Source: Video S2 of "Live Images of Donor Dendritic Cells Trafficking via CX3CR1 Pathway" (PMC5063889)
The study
The authors transplant hearts from CX3CR1-GFP/+ donor mice (B6 background) into the abdomen of fully mismatched BALB/c recipients. They image the beating graft and recipient lymphoid tissues at 3, 24 and 72 h after transplant to follow donor dendritic cells.

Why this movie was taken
It is one of several recordings of the cardiac graft at 72 h, in a live recipient under isoflurane. GFP (green) is driven by the CX3CR1 promoter and marks donor CX3CR1-expressing cells, which the authors treat as donor dendritic cells. TAMRA-dextran was injected intravenously as a blood pool tracer; red is presumably this tracer, though the paper does not state the colour. Imaging used a custom video-rate confocal microscope with a narrow lens probe (1 mm optics) and a suction tube to reduce heart motion. Single square field; no clock or scale bar is visible in the frames supplied, and frame interval and scale are not given.

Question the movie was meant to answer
What do GFP-positive donor cells in the graft look like at this time, and does their position or shape change during the recording?

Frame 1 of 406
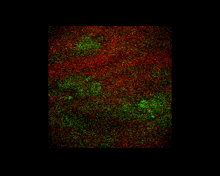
Three days after transplant, this mouse heart graft still holds donor CX3CR1-expressing cells and seems to be supplied with recipient blood. Cardiac mononuclear phagocytes normally sit between muscle fibres and capillaries, sampling antigen and clearing debris. After transplantation, donor dendritic cells can carry intact donor MHC to recipient lymphoid tissue and prime alloreactive T cells, while recipient leukocytes, unlabelled here, enter the graft. The movie asks whether the donor cells that remain are moving or changing shape. GFP reports CX3CR1 promoter activity, not dendritic identity; in other work, many CX3CR1-positive heart cells are resident macrophages.

The GFP-positive cells lie in separate patches, mostly flanking a broad oblique band of presumed dextran that contains little GFP. That arrangement fits cells in tissue beside perfused vessels, but the band has no sharp wall, so it could be several capillaries, a blurred larger vessel or leaked tracer. One compact, bright GFP body, with smaller bright spots nearby, is probably a cell near the focal plane; the diffuse patches may be deeper cells or clusters. Noise and blur hide any dendrites. A single frame cannot show migration, and later shifts must be separated from heartbeat by checking whether cells move relative to each other and the dextran.

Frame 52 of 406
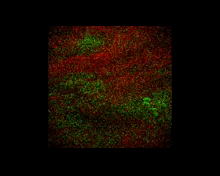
The donor GFP-positive cells already in view stay in place within the graft, while a faint newcomer appears late in the interval. The compact bright cell, its smaller neighbour and the patch across the dextran band all shift by about the same small amount in the same direction, and the band moves with them. The displacement reverses rather than building up, so residual heartbeat or recipient breathing probably carries the muscle, vessels and cells together.

From about frame 38 a dim, compact GFP-positive body emerges above the far end of a thin, dextran-rich strip that had held none. It shifts by slightly less than its own width toward the main band by the end, so at least one cell is probably moving through the tissue or its vessels. It is too faint here to tell arrival along the strip from movement into focus.

The bright cell briefly looks split into two curved parts, and its neighbour hooked; tissue motion during scanning explains such single-frame outlines better than dendrite extension. The frame interval is unknown, so slow crawling by the other cells could be missed. Dextran stays concentrated without clear spread.

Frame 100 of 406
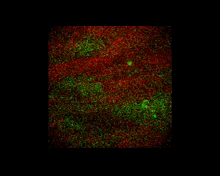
The faint newcomer becomes a clear, mobile cell that travels through this part of the graft, while the donor cells already in view stay put. Its compact, GFP-positive body moves about four of its own widths relative to the resident bright cell, in three phases. It advances quickly at first, halts for about twenty frames from frame 62, then advances again to the end. Heartbeat cannot explain this, because the resident cells and vessels show no matching displacement.

The cell keeps to the upper margin of a thin, dextran-rich branch rather than its brightest line. Free flow would probably sweep a cell away, so it may be rolling or crawling on endothelium; CX3CR1-positive monocytes patrol vessels in the normal mouse heart (PMC7010807). Interstitial migration alongside the branch remains possible. Because recipients lack GFP, it is probably of donor origin, but its mixed GFP and dextran-channel signal could reflect overlapping plasma, dextran uptake or an autofluorescent recipient leukocyte. The resident cell's changing ring-like outline shows no sustained extension.

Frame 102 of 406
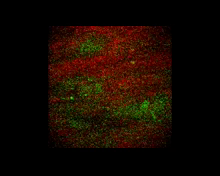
The mobile cell is probably slipping out of the imaged plane, while a second compact GFP-positive body, faintly present at this site since the start, comes into sharper focus on the opposite side of the field. The mobile cell springs back by nearly its own width relative to the resident bright cell, then hardly moves, becoming smaller, dimmer and richer in dextran-channel signal. The size of the recoil matches its repeated frame-to-frame wobble, so it need not be a true reversal of travel. GFP protein cannot be switched off this quickly, so a change in depth explains the fading best.

The second body brightens in place, beside the edge of a GFP-positive patch and near a short dextran-rich segment, perhaps a small vessel. It is therefore better read as a stationary cell carried into focus than as an arrival. The faint spots beside it, along the same segment, could be a process or neighbouring cells. The resident cell loses its ring outline and its neighbour looks elongated, again without sustained displacement, which supports a focus shift over dendrite extension.

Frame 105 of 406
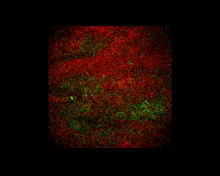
The graft tissue is probably shifting in depth, bringing perfused vessels further into focus. The donor GFP patch above the dextran band fades steadily, and the large patches below also weaken, while the band brightens and gains a clearer upper edge joining an oblique arm, perhaps a vessel branch. Losing GFP-positive cells in so few frames is unlikely, and a dextran-poor margin persists beside the band, so a focus change explains this better than leakage.

The mobile cell takes two further steps relative to the tissue, toward the second body's side, then gives back most of that distance. Because a similar forth-and-back shift accompanies each small movement of the tissue, every three to four frames, this reversal does not show backtracking and favours neither crawling nor rolling. The cell dims but remains visible. Its dextran-channel share fluctuates, so overlapping plasma or noise remains plausible.

The second GFP body stays in place and bright as the patches fade, becoming short and oblong, so it is probably a compact, lodged cell at a different depth from them.

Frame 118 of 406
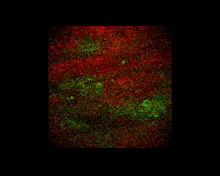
The graft tissue has probably moved out of and back into the imaged plane, with its donor cells still in place. The GFP patches fade further until about midway, while the dextran band brightens. The trend then reverses: the patches, including the resident bright cell and its smaller neighbour, return in nearly the same positions as the band dims. This reversal strengthens the depth-shift explanation over cell loss or dextran leakage.

The mobile cell fades with the patches but leaves a weak GFP trace, which sits just ahead of its last clear position and brightens into a compact, rounder body as the patches return. The trace links the two sightings, so this is very probably one cell, and it has moved roughly one of its own widths toward the second body's side while that body stayed put. Its clearer GFP signal fits better focus, not new expression.

The second body remains lodged and visible throughout, then dims at the end as the nearby dextran segment weakens, suggesting similar depths.

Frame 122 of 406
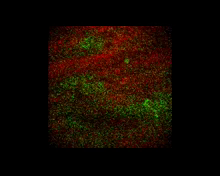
The mobile cell wobbles without clear progress, though these few frames cannot show whether it is held. Its compact GFP-positive body shifts with the resident bright cell, its neighbour and the second body. Relative to them, it also moves away from the second body's side by about its own width, then returns about halfway. The tissue itself moves forth and back every three to four frames, so this interval spans only about one such cycle. Uneven stretching of the beating muscle could produce the wobble, and so could blood flow rocking a loosely attached cell. A pause, firm adhesion to endothelium and slow continued travel therefore all remain possible.

The mobile cell stays rounded and extends no lasting process, and its GFP briefly brightens, probably through better focus. The second body holds its position but fades, while the donor patch above the dextran band stays put and becomes more distinct, as expected if they lie at different depths. Dextran shows no progressive spread, so new leakage is not evident.

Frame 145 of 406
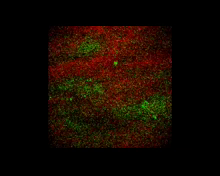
The mobile cell travels again toward the second body's side, leaving the thin branch and crossing the dextran-poor gap between it and the main dextran band. For about the first half of the interval it only wobbles relative to the resident bright cell. It then advances and ends roughly two of its own widths farther on, close to the bend of the main band. The resident cell and the patch above the band show no matching displacement, so tissue motion cannot explain this travel. The last and largest step is partly the recurrent wobble.

The slow phase was therefore temporary. Intermittent adhesion to endothelium followed by crawling or rolling fits this stop-and-go path, but the gap shows no clear perfused channel. The cell may be following a capillary too small or too deep to see, or crawling through the interstitium between the vessels. It stays compact, with no lasting leading process, and its stronger GFP probably reflects better focus.

A faint spot at the second body's site remains without travel. The streak between the resident cell and its neighbour is clear in some frames and weak in others, without getting longer.

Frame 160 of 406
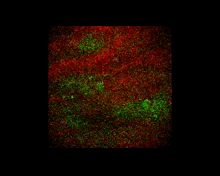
The mobile cell stops making clear progress and fades near the edge of the imaged plane. It first slips back from the second body's side relative to the resident bright cell, advances again, then partly retreats, finishing with almost no net travel beside the dextran band. The slip-backs match its usual wobble, so they do not undo the travel of the previous interval; the cell has kept the ground it gained and slowed. Loose tethering to endothelium or lodging beside a vessel both remain possible. Its small shift across the band is shared in part by the donor patch above, so the muscle probably deforms locally.

Its GFP weakens, briefly recovers, then nearly disappears, too fast and too reversibly for loss of GFP protein. The resident cell stays bright, so the whole field has not simply dimmed; the mobile cell has probably changed depth by itself or through uneven tissue motion.

A compact spot at the second body's site persists in place, supporting a lodged cell. Neither cell shows a lasting process, and dextran shows no progressive spread.

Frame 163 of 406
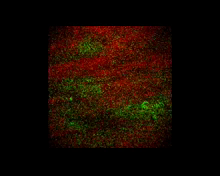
The mobile cell is still held in place, and it hovers near the edge of the imaged plane rather than leaving it. Its compact GFP-positive body returns clearly in the next two frames, then fades almost completely again. Over the interval it shifts by about the same small amount and direction as the donor patch above the dextran band, the resident bright cell and the second body's spot. The muscle therefore probably carries them all together, and the cell shows little independent travel. My last note read its fading as a likely exit; that loss was only temporary.

Such rapid, reversible flickering fits a lodged or tethered cell rocking in depth with the beating graft, though it does not show whether the cell is inside a vessel or beside it. The second body's spot stays compact, supporting lodging. The resident cell's curved outline has come and gone before, so it is not evidence of dendrite extension.

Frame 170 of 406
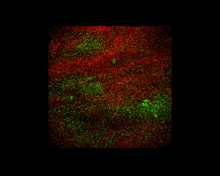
The mobile cell remains held in one place, and its GFP signal recovers as it probably comes back into the imaged plane. It stays at the fork between the dextran band and its oblique arm, wobbling by no more than about its own width relative to the resident bright cell. Its GFP is barely detectable at first, returns, weakens midway, then sharpens into a rounded body in the last two frames, a pattern that fits depth rocking better than renewed expression. This longer stay strengthens the case for lodging or firm tethering, and I see no sustained crawling or rolling.

The cell is clearest as the lower part of the band dims, and it then sits in a dextran-poor strip beside the brightest signal. That hints that it lies at the vessel wall or just outside, but two frames cannot settle this.

The second body also remains in place. The resident cell's outline varies without lasting extension, and dextran shows no progressive spread.

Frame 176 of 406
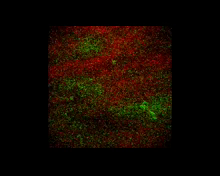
The mobile cell stays held beside the dextran band and makes no net journey. Relative to the resident bright cell, it jumps by nearly its own width at first, drifts back over the next three frames, then ends close to where it began. Its GFP is strong for most of the interval, peaks one frame before the end, then drops sharply, which fits depth rocking. It repeatedly sits just off the end of the brightest dextran, modestly supporting a place at or outside the vessel wall, although blur could hide a slower-filled lumen.

The resident cell's neighbour changes from a compact spot to an elongated body reaching toward the resident cell over the last three frames. It could be a cell body or process tilting into focus; similar shapes have vanished before, so growth is not shown. The second body stays lodged but dims, and the donor patches persist.

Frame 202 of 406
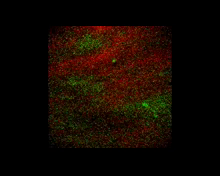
The mobile cell remains held at the fork of the dextran band, and it now stays visible throughout. Relative to the resident bright cell, it rocks back and forth by about its own width every three to four frames, along much the same axis, and the muscle and vessels move with the same rhythm. This repeated motion fits a tethered or lodged cell carried by heartbeat or breathing better than crawling. The cell moves more than the vessel beside it, so local muscle strain or pulsing blood probably adds to the rocking. It lengthens briefly and then becomes compact again, so no lasting process forms.

A small dextran-poor wedge adjoins the cell on the side away from the band. The wedge was already there before the cell arrived, so it is probably tissue between the band and the thin branch. This suggests a position at the vessel wall or just outside, though blur prevents proof.

The resident cell's neighbour shrinks from its elongated shape to a small spot, which argues against process growth. The second body keeps its place but dims until single frames barely show it, while the donor patches persist.

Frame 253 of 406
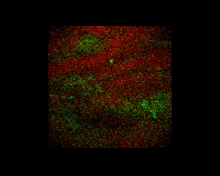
The mobile cell stays anchored at the fork of the dextran band and keeps its rounded body. It goes on rocking by about its own width every three to four frames, in step with the tissue, while its average position creeps about half a width farther toward the band. Steady rocking fits a lodged or firmly tethered cell moved by heartbeat, breathing or blood flow; the slight creep could be very slow crawling or settling tissue, not active patrolling. Its GFP persists, so it probably now stays closer to the imaged plane. The dextran-poor wedge still adjoins it, consistent with a place at or outside the vessel wall.

A thin GFP-positive link between the resident cell and its neighbour recurs along nearly the same line, clear in some frames and broken in others, and it persists when the interval is taken as a whole. It is better read as a stable process or one elongated cell blurred by motion than as growth. The second body is hard to make out in single frames but remains faintly at its place. Donor patches persist, and dextran shows no progressive spread.

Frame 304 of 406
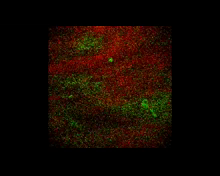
The mobile cell remains anchored just below the fork of the dextran band, still rounded and clearly GFP-positive. Relative to the resident bright cell, it rocks by about its own width all through the interval, every three to four frames, and its average position now hardly changes. The slight creep toward the band has therefore nearly ended. This again fits a lodged or firmly tethered cell moved by the beating muscle or by breathing, with no patrolling seen.

The dextran-poor wedge still lies on the side away from the band. Because it predates the cell, it marks a gap between vessels rather than plasma pushed aside by the cell. The cell sits where signal falls from band to wedge, so it could be on either side of the wall.

The resident cell and its neighbour are joined again by a GFP-positive streak midway, and at the end an elongated neighbour still points toward the resident cell's ring-like body. Repetition along one line favours a stable process or elongated cell, without showing growth. The second body is faint but brightens in place near the end, so it is out of focus rather than gone.

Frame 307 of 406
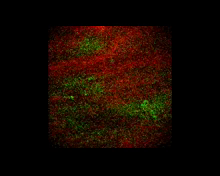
The mobile cell probably rocks out of the imaged plane again while still anchored at the fork. Relative to the resident bright cell, it swings by about its own width toward the band, then returns to its starting place as its GFP-positive body shrinks and fades to a faint trace. With almost no net travel, fading fits a depth change better than departure or loss of GFP protein.

The dextran band and its oblique arm stay bright and become somewhat better defined as the cell fades, so the cell probably lies at a slightly different depth from the clearest part of the vessel. This does not show which side of the wall it is on.

Below the band, a small GFP-positive spot at the patch edge, weakly present from the start, brightens in place in the last two frames, suggesting that the patch contains separate cells. The second body brightens in place, which supports lodging. The resident cell keeps its ring-like outline, while its link to its neighbour blurs into the surrounding signal without clear retraction.

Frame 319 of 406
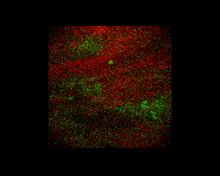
The graft tissue goes through another brief excursion in depth, then carries the mobile cell back into the imaged plane, still anchored at the fork of the dextran band. The donor patch above the band dims and the dextran brightens until past mid-interval, then both reverse, as in the earlier excursion when the cell was still travelling. The cell's GFP stays near the noise for most of this time, then returns as a compact body and brightens sharply at the end. It reappears within about half its own width of its earlier position relative to the resident bright cell, so re-focusing explains the return better than a new cell arriving or renewed expression.

As it returns, the second body fades in place and the small spot at the patch edge weakens. These opposite changes, now seen in two excursions for the second body, support lodged cells at different depths, with the second body nearer the plane where dextran is brightest.

The resident cell and its neighbour blur and re-sharpen together; the neighbour again looks elongated, without showing growth. The dextran signal falls back as the cell returns, so new leakage is unlikely.

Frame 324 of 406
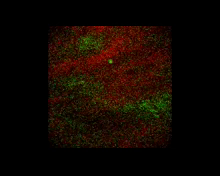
The mobile cell remains anchored just below the fork of the dextran band, and this time it stays in focus, with its GFP clear in every frame. Relative to the resident bright cell it barely moves at first, swings back along the band by about its own width one frame before the end, then returns almost to its start. That quick, fully reversed swing again fits a lodged or tethered cell rocked by uneven muscle strain or pulsing blood, with no patrolling. It remains rounded, without a lasting process.

The second body fades into noise while the mobile cell stays clear, as expected if the two lie at different depths. The resident cell holds its compact shape until the last frame, then blurs into its patch as its neighbour appears as a slanted streak pointing toward it; one such frame supports no growth or retraction. At the same time the oblique arm of the dextran band sharpens and the rest dims, probably because the tissue tilts or shifts in depth, since dextran does not spread.

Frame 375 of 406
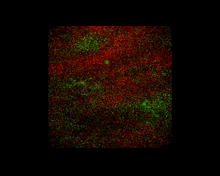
The mobile cell remains anchored near the fork of the dextran band, and its rocking neither grows nor fades. Relative to the resident bright cell, it swings by about its own width along the band every three to four frames from beginning to end, and the average position hardly changes. The tissue moves with the same rhythm but less widely, and the donor patch above moves less than the cell, so uneven muscle strain or pulsing blood rocking a lodged or tethered cell is the likelier cause. The last frame catches the cell at one extreme of its swing, away from the resident cell, which does not show renewed crawling. The body stays round, and its GFP fluctuates between frames without a lasting fall, probably through small changes in depth.

In the patch below the band, a short GFP-positive streak and a separate spot recur near the same places, supporting several donor cells there, or one with a process. The resident cell's slanted neighbour also keeps its place, without lasting extension, and dextran shows no progressive spread.

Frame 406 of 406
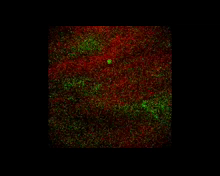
The mobile cell stays tethered or lodged near the fork of the dextran band, and its last displacement proves reversible. Relative to the resident bright cell, it keeps rocking every three to four frames, usually by about its own width and occasionally by up to two, and it finishes within the same range. Muscle strain, breathing or pulsing blood still explains this motion better than crawling. Its GFP varies moderately, but the dim frames fall at both ends of its swing, so sideways position does not predict focus. It ends round and bright, without a lasting process.

The resident cell and its slanted neighbour keep their places, as do the donor patches. Their joined outline, a hooked body with a thin bridge to a smaller bulb, has kept the same form, which favours a stable process or one elongated cell over growth. Dextran shows no progressive spread. Over this recording, whose duration is unknown, most donor cells stay put; only the compact cell travels early, then slows and is held. Whether it sits inside the vessel or beside it remains unresolved.

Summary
Three days after transplant, donor CX3CR1-expressing cells persist in this graft beside dextran-filled structures, presumably perfused vessels. In other work such cells include resident macrophages and patrolling monocytes (PMC7010807) as well as dendritic cells, so GFP alone does not identify them. From frame 1 to 406 the bright resident cell and its neighbour keep their places and their joined outline. Tissue, vessels and cells rock together every three to four frames, probably with heartbeat or breathing. The second compact body is present from the start, lodged throughout.

One compact cell behaves differently. It emerges at about frame 38 beside a thin dextran-rich branch and travels about nine of its own widths by frame 170. It moves in steps, with a halt between about frames 62 and 82. It follows the branch's margin, crosses a dextran-poor gap and slows at the edge of the main band. It creeps about one further width by about frame 250 and then only rocks. Around frames 102-118 and 305-319 the tissue shifts in depth and back: GFP patches and mobile cell fade while dextran and the second body brighten. Dextran shows no progressive spread.

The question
The movie answers this partly. GFP-positive donor cells appear as compact bodies, as a hooked resident cell joined by a thin bridge to a smaller bulb, and as diffuse patches whose cells cannot be resolved. Most do not change position. One cell clearly moves, from about frame 38 to 170, then is mostly held through frame 406. Single-frame outlines vary, but the resident pair has the same shape early and late, so no process growth is shown. Blur, depth shifts, and missing scale and frame interval prevent measuring speed or naming cell types.

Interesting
First, the mobile cell slows near the vessel fork. It could be a patrolling monocyte adhering to endothelium, or a cell lodged beside the vessel. Companion Video S3 shows the same field, with a compact GFP body about ten widths farther along the main band; its caption places the cell in a cardiac vessel. If it is the same cell and S3 was recorded later, the hold was temporary. That favours a vessel route, but the dextran-poor gap it crosses here leaves interstitial crawling possible. I am confident that it slows, but not of the cause. Endothelial labelling with depth stacks would locate it. Blocking LFA-1, which detaches patrolling monocytes in other healthy tissues (PMC5742122), would test adhesion.

Second, a GFP-positive bridge joins the resident cell and its neighbour. It is clear only in some single frames but present throughout the recording. It could be a stable process, contact between two cells, or one elongated cell. Confidence is high that the structure is real, low on which it is. Sparse membrane labelling and gated three-dimensional imaging would distinguish these.

Third, the diffuse patches are several times wider than the mobile cell. They could be out-of-focus donor cells, but autofluorescent muscle could contribute. Confidence is low. Imaging GFP-negative donor grafts at the same settings, then staining sections for GFP, CD11c, CD64 and MHC class II, would test this.

